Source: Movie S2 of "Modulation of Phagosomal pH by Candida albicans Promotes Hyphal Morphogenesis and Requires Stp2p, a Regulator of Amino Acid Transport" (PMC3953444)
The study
The authors co-culture the fungal pathogen Candida albicans, which can grow as yeast or as hyphae, with macrophages, and test how Stp2p, a transcription factor that regulates amino acid permease genes, affects the interaction.

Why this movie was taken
It shows the stp2Δ mutant (no STP2); a companion movie shows wild type under the same conditions. Log-phase fungal cells were added in equal numbers to adherent RAW264.7 mouse macrophages in a glass-bottom dish, in CO2-independent RPMI medium at 37°C, on an inverted microscope. Single greyscale transmitted-light panel; no fluorescent marker is described for this experiment. Images were taken every 3 min; the caption says for 9 h, but the file has only 85 frames (about 4 h at 3 min per frame), so the true span or frame spacing is unsure. No clock or scale bar is seen in the first and last frames.

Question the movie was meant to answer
What happens over time to the mutant fungal cells, inside or outside macrophages, and to the macrophages themselves, in shape, position and integrity?

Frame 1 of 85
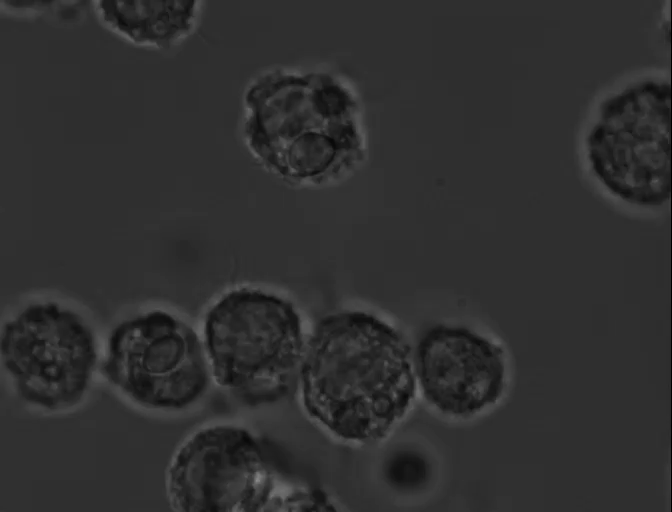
RAW264.7 macrophages engulf *Candida albicans* yeast by recognising cell-wall sugars and wrapping actin-driven membrane around them, then normally acidify the phagosome and load it with hydrolases. Earlier culture work showed that *C. albicans* can resist such acid: it imports amino acids as a carbon source, releases the surplus nitrogen as ammonia and raises the surrounding pH, which favours the switch from yeast to hypha. Whether this ammonia is what starts hyphae inside phagosomes was later disputed (PMC6134096, PMC7521896). Stp2p turns on the permease genes for that import, so the movie asks whether a mutant lacking it can still form hyphae inside a phagosome and break out, or stays confined.

At the start, uptake has probably already happened. The isolated macrophage and one in the row of touching cells each hold a smooth, sharply outlined round-to-oval body, most likely a yeast cell in a phagosome, although without a label a large vacuole, or a yeast lying on the surface, is possible. The isolated cell also shows a darker, less focused round body, perhaps a second yeast. Neither sharp body bears a germ tube, and no hyphae appear elsewhere. A defocused dark sphere beside the row may be a yeast not yet taken up. The macrophages are rounded and granular with continuous, finely ruffled edges, so they look intact and little spread. Phagosome pH cannot be read here; fungal shape and host integrity must serve as the readouts.

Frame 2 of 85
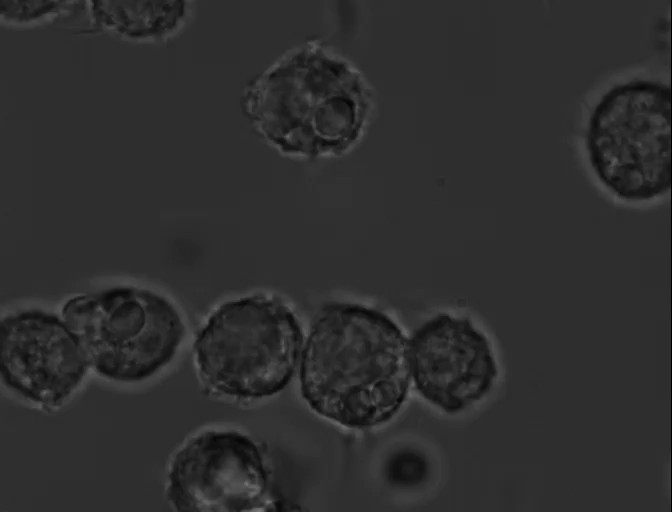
The macrophages are actively moving and carrying their probable yeast cargo with them. The loaded cell in the row has pulled away from one neighbour, opening a gap, and pressed against the other, where it extends a smooth, rounded lobe. That lobe could be a pressure-driven bleb or an actin-filled protrusion; one frame cannot separate them. The isolated macrophage has also shifted and changed outline, and its enclosed body now sits at a different side of the cell. Movement this fast probably reflects actomyosin contraction and cortical remodelling.

Both bodies travel with their hosts, so they are held by the cells, which fits a phagosome, although a firmly bound surface yeast would move too. The row cell's body looks rounder than before, probably because it rotated. Neither body has a germ tube. The larger macrophage shows small round compartments more clearly, either vacuoles or small yeast. The dark sphere has stayed put, uncaptured, and the hosts look intact.

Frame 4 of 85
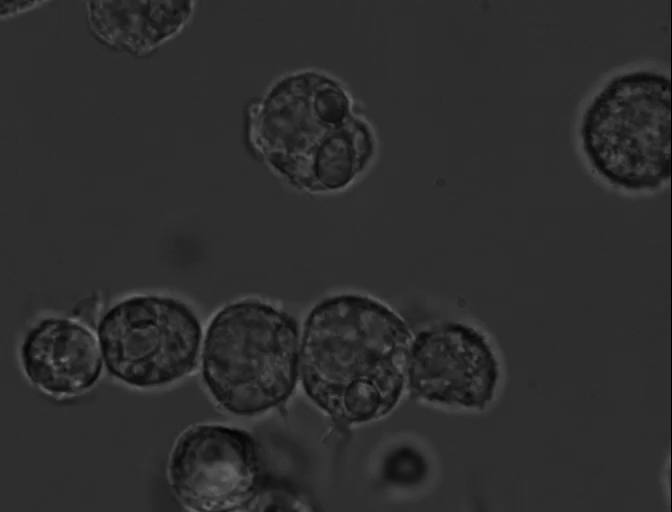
The isolated macrophage again shows two probable yeasts, one round and one oval, so the darker body seen at the start was probably a second yeast rather than part of the host. The round one was lost from view and came back within one frame. A *C. albicans* bud takes about an hour or more to reach that size, so this is not new growth; host rotation or a focus change probably hid it and brought it back. Neither body has a germ tube.

The macrophages keep remodelling their surfaces. The isolated cell put out a thin, pointed sheet, probably actin-driven, then lost it and bulged smoothly around the oval body. In the row, the loaded cell withdrew its lobe, rounded up and closed the gap to its neighbour, so that lobe was transient. Its cargo is now less distinct among several compartments, more likely from a focus change than digestion this quickly. The larger macrophage shows one clear round body, a yeast or vacuole. The hosts still look intact, and the dark sphere remains uncaptured.

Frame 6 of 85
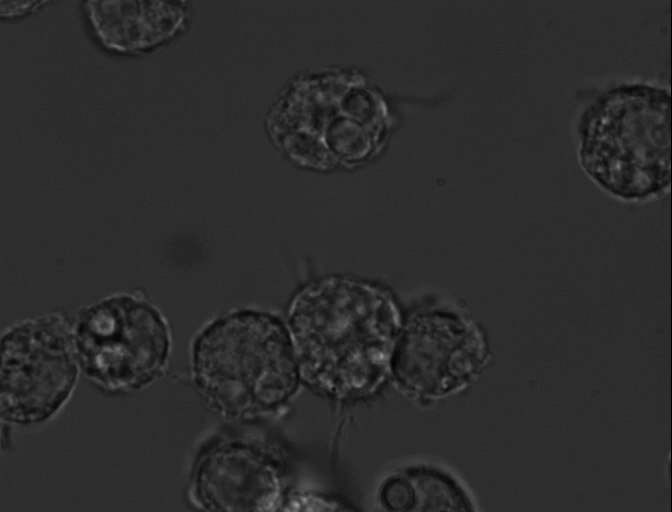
A macrophage below the row has reached the free dark sphere and appears to be capturing it. In one frame interval its rounded front advanced until the sphere lay just inside its margin. The sphere then came into sharper focus as a smooth round body and moved back with the cell, so it is at least firmly held. This supports the guess that it was a yeast; a closed phagosome is likely, but surface binding is not excluded. Uptake probably relies on actin-driven membrane spreading around the fungal wall.

The loaded row cell and its outer neighbour have pulled away from the others. The loaded cell briefly showed two distinct round bodies, which then turned bright, probably through focus. The larger macrophage now bears long, hair-thin processes, and the isolated cell has one too. These are probably filopodia or retraction fibres, being much thinner than hyphae. The isolated cell's oval body now looks round, consistent with rotation. No germ tube or host rupture is visible.

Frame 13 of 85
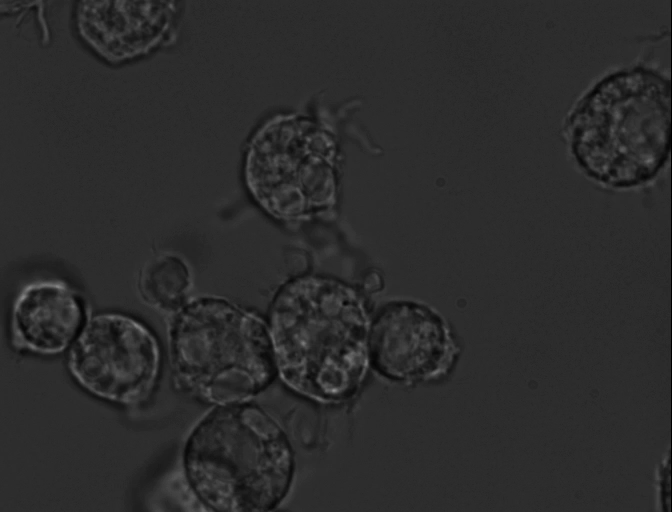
The macrophages are still crawling and rearranging their contacts with their cargo inside, and the mutant fungi show no clear germ tube. The isolated macrophage has moved toward the row, carrying the same smooth round and oval bodies. The loaded row cell's sharp body passed along its edge and briefly sat at the contact with its neighbour before fading, more likely by rotation than by transfer or digestion. The macrophage below has come up to touch the row; it and the cell above contain pale oval bodies, either vacuoles or yeast.

Thin strands appear and vanish on different sides of the macrophages between frames. Hyphae would persist and lengthen, so these are probably filopodia or retraction fibres. Small rounded bodies have just appeared against the row; the largest is about yeast-sized and could be an arriving yeast or a membrane bleb. No rupture is evident. The macrophage that captured the sphere has left view, so its cargo's fate is unknown. The interval is too short to show that hyphal growth is blocked.

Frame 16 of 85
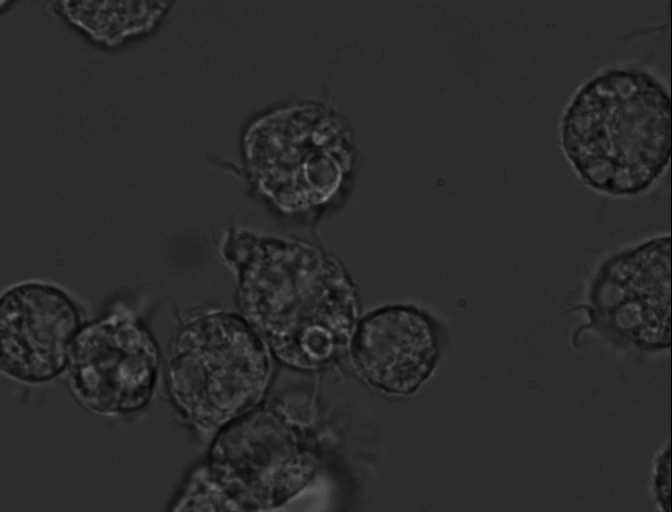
The larger macrophage in the row has polarised and started to crawl toward the isolated cell, taking its cargo with it. After holding a rounded shape, it lengthened within one frame interval and pushed out a ruffled tip, while a sharp round body, probably a yeast in a phagosome, stayed near its trailing margin. Actin assembly at the front and myosin contraction behind probably drive this.

The isolated macrophage still holds a smooth round body. Its processes grew long, kinked and then shortened or vanished between frames, which supports filopodia or retraction fibres rather than hyphae. The yeast-sized body noted against the row was gone one frame later, so a bleb or ruffle is now more likely than a yeast, although one that drifted away is possible.

Several hosts, including one entering the field, show pale round compartments that could be vacuoles or yeast. No germ tube or host rupture is evident, so any intracellular mutant yeast remain confined so far.

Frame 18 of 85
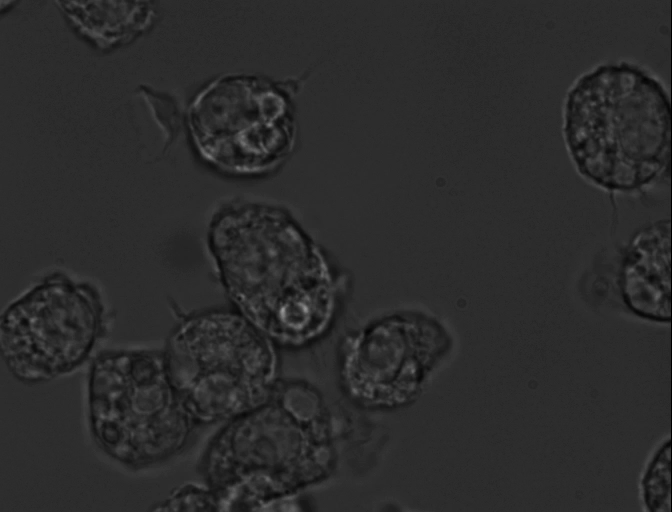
The macrophages are re-sorting their contacts by crawling in short bursts, while the probable yeasts ride inside without visibly germinating. The larger macrophage lost its ruffled tip and rounded up, then lengthened again in much the same direction. Its front is therefore unstable, but its sharp round body stayed near the rear at about the same size. The neighbour on its outer side has detached and pushed a blunt lobe away from the group. At the other end, the loaded row cell left its outer neighbour and flattened against the middle cell, probably by trading cortical tension for adhesion.

The isolated macrophage moved off and spread thin, folded sheets on opposite sides, probably actin-driven lamellae. It now shows two compact bodies side by side, consistent with its earlier two yeasts, although their switch in contrast suggests a focus change. The lower macrophage's pale, rimless compartment looks more like a vacuole than a walled yeast. No hypha or host lysis is evident, but a few minutes cannot establish a growth block.

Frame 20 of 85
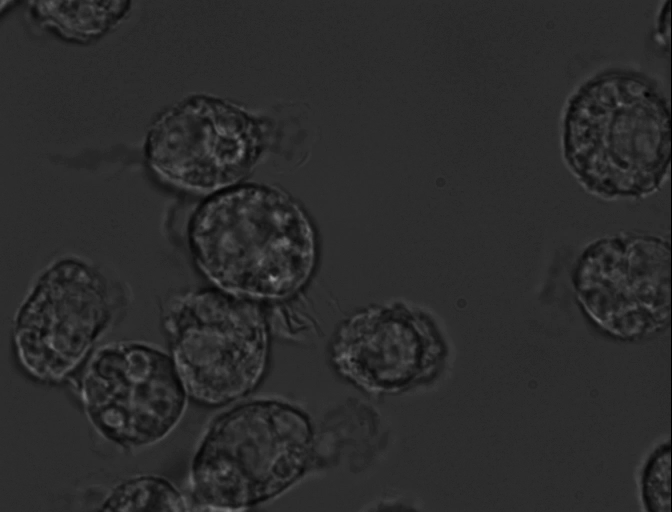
The larger macrophage has reached the isolated one, so its bursts of crawling did add up to directed movement. The isolated cell shifted toward it as well, and once their margins met the larger cell rounded up, leaving thin kinked folds and fibres at its rear, probably membrane still attached to the substrate. Its sharp round body blurred and is no longer distinct; cell rotation or defocus is likelier than digestion in so few frames.

The middle macrophage pushed out a lobe holding a pale, rimless disc and withdrew it one frame later, while the lower cell's similar pale compartment also disappeared. Such turnover suits vacuoles or macropinosomes formed from ruffles better than walled yeast. The loaded row cell gave up its flattened contact, rounded, and touched its outer neighbour again; it shows at least two rimmed round bodies, possibly yeasts, in changing positions. None of the candidate fungi bears a germ tube, and every host margin in view looks intact.

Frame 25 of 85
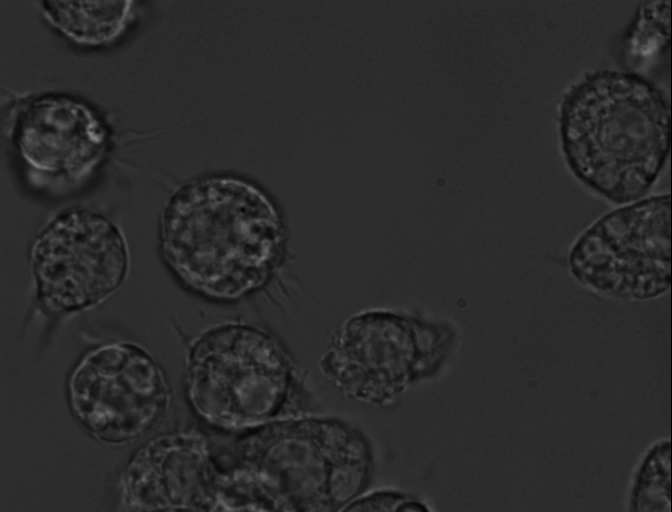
The macrophage cluster breaks apart, and each host carries its contents off. The isolated macrophage stayed against the larger one briefly, then stretched a smooth lobe away with a sharply rimmed round body, probably a yeast, left at its rear. Within one more frame it had detached and rounded up. Front protrusion, loss of adhesion and rear contraction would explain this; the straight fibres left behind are probably retraction fibres.

The larger macrophage's round body reappeared as a dark-rimmed ring near its margin, then blurred again, supporting rotation or defocus over digestion. The loaded row cell, now free of its neighbours, still holds several rimmed compartments, too many to count all as yeasts. The lower cell pushed out a lobe with a clear disc that soon vanished, fitting a transient vacuole or macropinosome. Some large, central pale ovals I called vacuoles or yeast may be host nuclei.

No germ tube or lysis is visible, so candidate mutant yeasts remain confined, though probably for little over an hour.

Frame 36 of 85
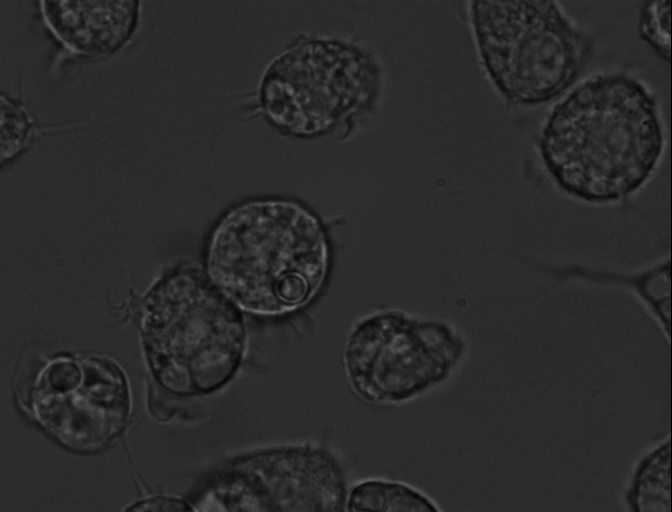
The probable yeasts stay confined while their hosts keep crawling. The larger macrophage again shows a sharply rimmed round body, which keeps about the same size through repeated changes in contrast and forms no germ tube. The vacuole-rich macrophage likewise keeps a rimmed body near its margin. In the companion wild-type movie, blunt fungal filaments have already stretched one host by this frame, so the lack of hyphae here fits delayed or impaired filamentation.

The isolated macrophage carried its cargo out of view. At that edge of the field a host, perhaps the same one, briefly showed a large oval body touching a smaller dark-rimmed sphere, which could be a yeast with a bud or two bodies side by side. Another macrophage crawled steadily past the larger cell, with a ruffled front and fibres behind, probably driven by actin assembly and rear contraction. The cell touching the larger macrophage stretched and recoiled, but kept two pale compartments at one end; their persistence suggests durable vacuoles rather than the transient macropinosomes proposed earlier. Another host drew out a tapering extension that lasted several frames. It merges with the cell body, so it is probably a trailing tail rather than a hypha. No lysis is evident.

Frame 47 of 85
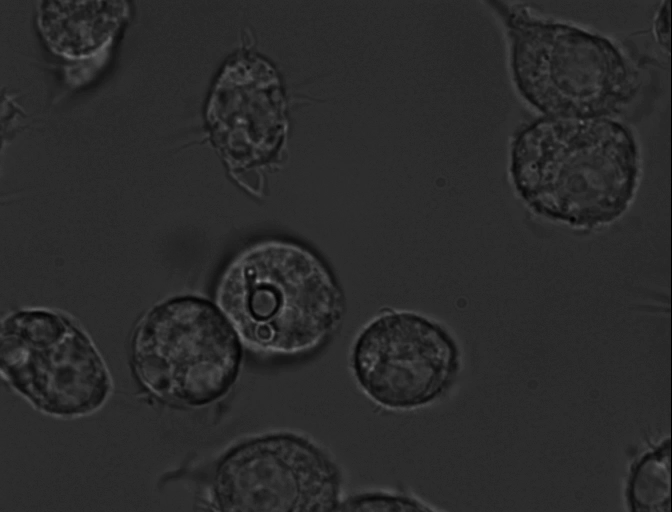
The probable yeast in the larger macrophage may be starting to grow. Its sharply rimmed round body has kept its size but now bears a thin, dark projection on one side, about as long as the body is wide and tipped by a dot, and touches a smaller ring on the other. The smaller ring could be a bud; the projection could be a short germ tube, but it looks narrow for one, so a tubule drawn from the phagosome membrane is also possible. A similar line and dot showed briefly earlier in the interval and then faded, so rotation into focus may explain part of the change. The earlier statement that this body bore no germ tube is no longer secure.

This host stays rounded with an intact margin, so nothing has broken out. Its neighbour stretched and rounded up again, separating the pale compartments that had sat together, which suits mobile vacuoles. The vacuole-rich macrophage keeps its round body without visible outgrowth.

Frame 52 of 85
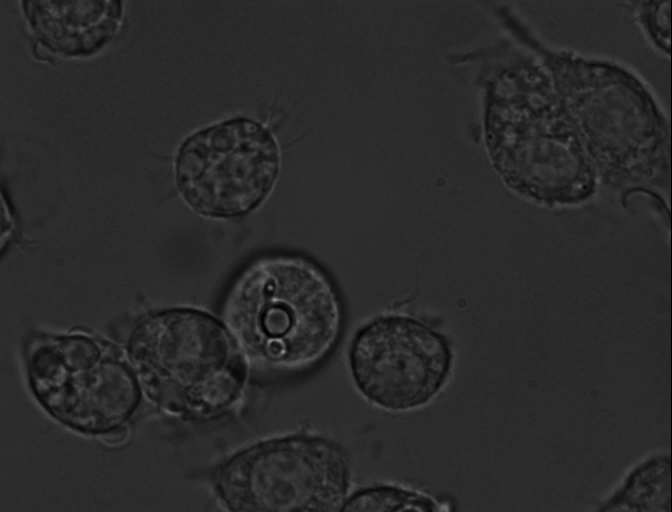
The mutant yeast in the rounded macrophage is not visibly growing. Its projection has stayed on the same side throughout, so it is a lasting structure rather than a passing focus effect, but its tip is no farther from the body than before; small changes in reach suit tilting. It now ends in a small dark-rimmed oval. In the companion wild-type movie, a new hyphal segment gained about one yeast diameter in a similar number of frames, so a stalled outgrowth, a membrane tubule or a small attached compartment is now likelier than a growing hypha. The smaller ring also persists at about the same size, as a slow bud or neighbouring vesicle might. A larger pale compartment beside it came and went, which suits a host vacuole.

The neighbouring macrophage spread until its margin overlapped this host, and the vacuole-rich cell crawled in and pressed against it. The paired macrophages flattened side by side, revealing probable nuclei. A hooked strand beside them appeared within one frame, too fast for hyphal growth, so it is probably a membrane edge. No host has lysed.

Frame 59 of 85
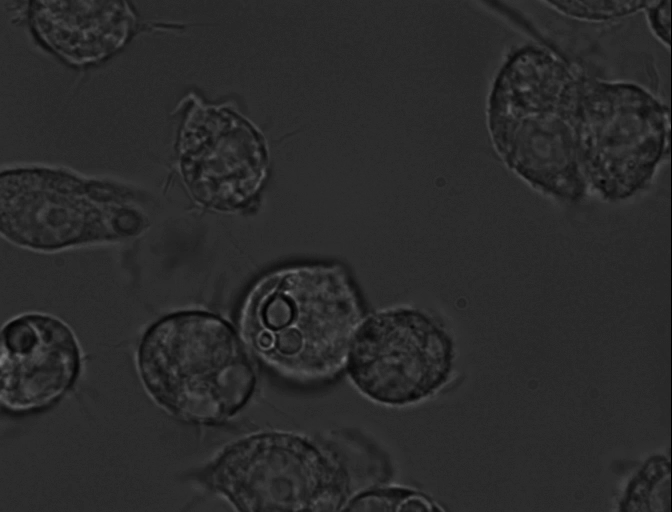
The probable mutant yeasts remain unbranched round bodies that their hosts carry about. In the rounded macrophage the main body has kept its size. Its thin projection is still short, and its oval tip has faded, so the case for a growing hypha weakens further. The small ring persists without clear enlargement, unlike an actively growing bud. The pale compartment beside it has returned more than once, so it may be a lasting vacuole that drifts through focus.

The vacuole-rich macrophage broke contact with its neighbour and briefly showed two rimmed bodies side by side, the outer one bulging its margin. It then rounded up with a body again well inside, so this was not escape or expulsion; the pair could be two yeasts or a mother and daughter. Another macrophage crawled in with a rimmed body, probably a yeast, in its tapered leading end, so cargo does not always trail. Hosts still crawl, spread and touch without visible lysis.

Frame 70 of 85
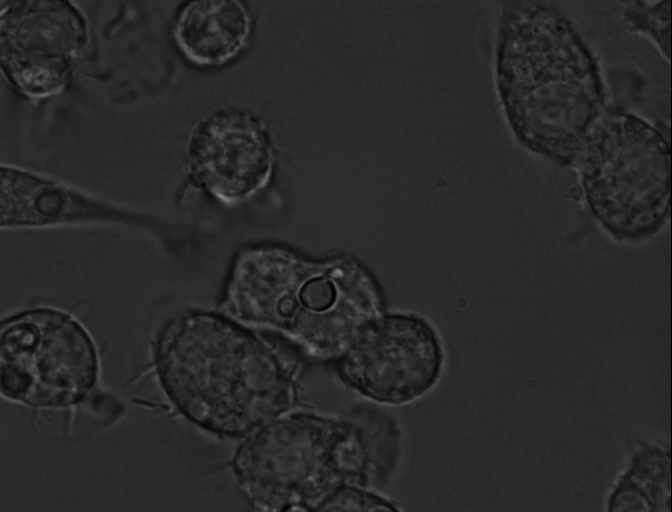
The probable mutant yeasts still do not filament, even as their hosts change shape strongly. At the end of the interval the macrophage that had stayed rounded lengthened over two frames and became waisted between two similar lobes, one pushed out beside its neighbour. This is probably the start of cytokinesis after its long rounded phase, although renewed spreading could look alike so early. Its main fungal body stayed smooth and the same size and lies in one lobe. The bright-tipped projection tilted in and out of view without growing, and at one point the body's rim was drawn to a point at its base; a phagosomal tubule or a stalled germ tube would both fit. The small ring turned with this body and stayed beside it without clear enlargement, which favours an attached, stalled bud, although a shared phagosome could also hold them together.

The tapered macrophage advanced with its rimmed body in front and a long tail behind, then reversed; that body now lies at the base of a new trailing extension. Cargo position therefore follows host polarity. The vacuole-rich cell shows two separated bodies, making two yeasts likelier than mother and daughter. No host has lysed. By this frame in the companion wild-type movie several hosts have burst around hyphae, which strengthens the case for impaired filamentation.

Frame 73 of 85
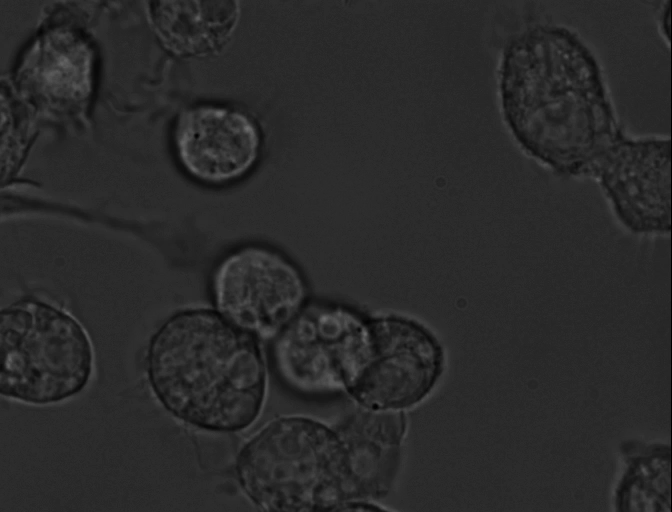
The host of the central probable yeast has almost certainly divided. Its two lobes were cleft apart over about two frames, then rounded into similar-sized cells, each about three-quarters of the former host's diameter. Halving a cell's volume should give 0.79, so this suits cytokinesis, and the second cell came from the host's own lobe rather than from an arriving neighbour. No chromosomes or midbody are clear. In other work, macrophages exposed to a filament-defective mutant always completed division, whereas hyphae spanning both daughters often blocked it (PMC3430961), so round cargo probably left the cleavage furrow free.

All the visible cargo stayed in one daughter. The main body, smaller ring and pale compartment clustered there sharply, then blurred as this cell rounded up and rose out of focus, so their apparent shrinkage is not evidence of digestion. All-or-none inheritance is also common for *Cryptococcus* yeasts and was put down to shared phagosomes (PMC2535564). The short projection is no longer distinct, and no hypha has formed.

Another macrophage touched the pair, recoiled with a trailing lobe and rounded up. The tapered macrophage carried its body out of view, leaving its tail. No lysis is evident.

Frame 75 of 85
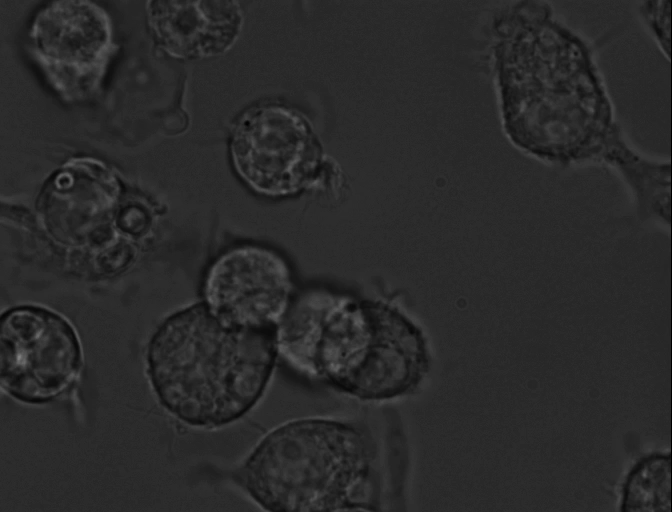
Host crawling, not fungal growth, still decides where the probable yeasts go. A macrophage at the edge of the field moved well into view within one frame interval, with a ruffled front. It is probably not the tapered cell returning, because it carries several bodies where that cell showed one thin-rimmed body. A dark-rimmed round body and a grainy oval one sit near its front, both about yeast-sized, and neither bears a germ tube. The small bright ring farther back, a little over half as wide as the round body, could be a vesicle, a bud or a small yeast.

The putative daughter macrophages remain separate. One now overlaps the larger neighbour, while the other's cargo has blurred beneath an overlapping cell, so its fate cannot be read. The macrophage that had touched the pair spread with short spikes, then rounded farther along, leaving a ruffled tuft. A bulb-tipped strand appeared along a faint sheet in one frame, which fits macrophage membrane better than a hypha. No host has visibly lysed.

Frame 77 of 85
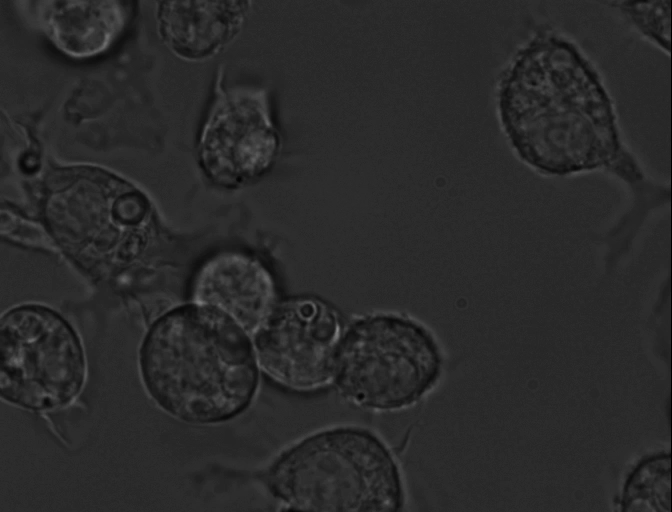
The central host has kept its fungal cargo, so the blurring noted earlier was overlap and defocus rather than loss. As its neighbour slid off, the cell rounded up with a smooth, unbroken margin, and a small dark-rimmed ring and a larger, paler body reappeared side by side near its edge. They are probably the same pair, since they keep about their earlier sizes and stay together, as an attached, stalled bud or a shared phagosome would. No projection or hypha is visible, though a short one could point out of focus.

The recently arrived macrophage flattened, revealing a probable nucleus, and kept its larger rimmed body without a germ tube. Its small ring left the cell body within one frame; a similar-sized bead now sits on a thin strand at the margin. It was probably a vesicle drawn into a retraction fibre, but shedding of a small particle is possible. The vacuole-rich macrophage at the field's edge pushed out a tapered tail and recoiled a frame later. No host has visibly lysed.

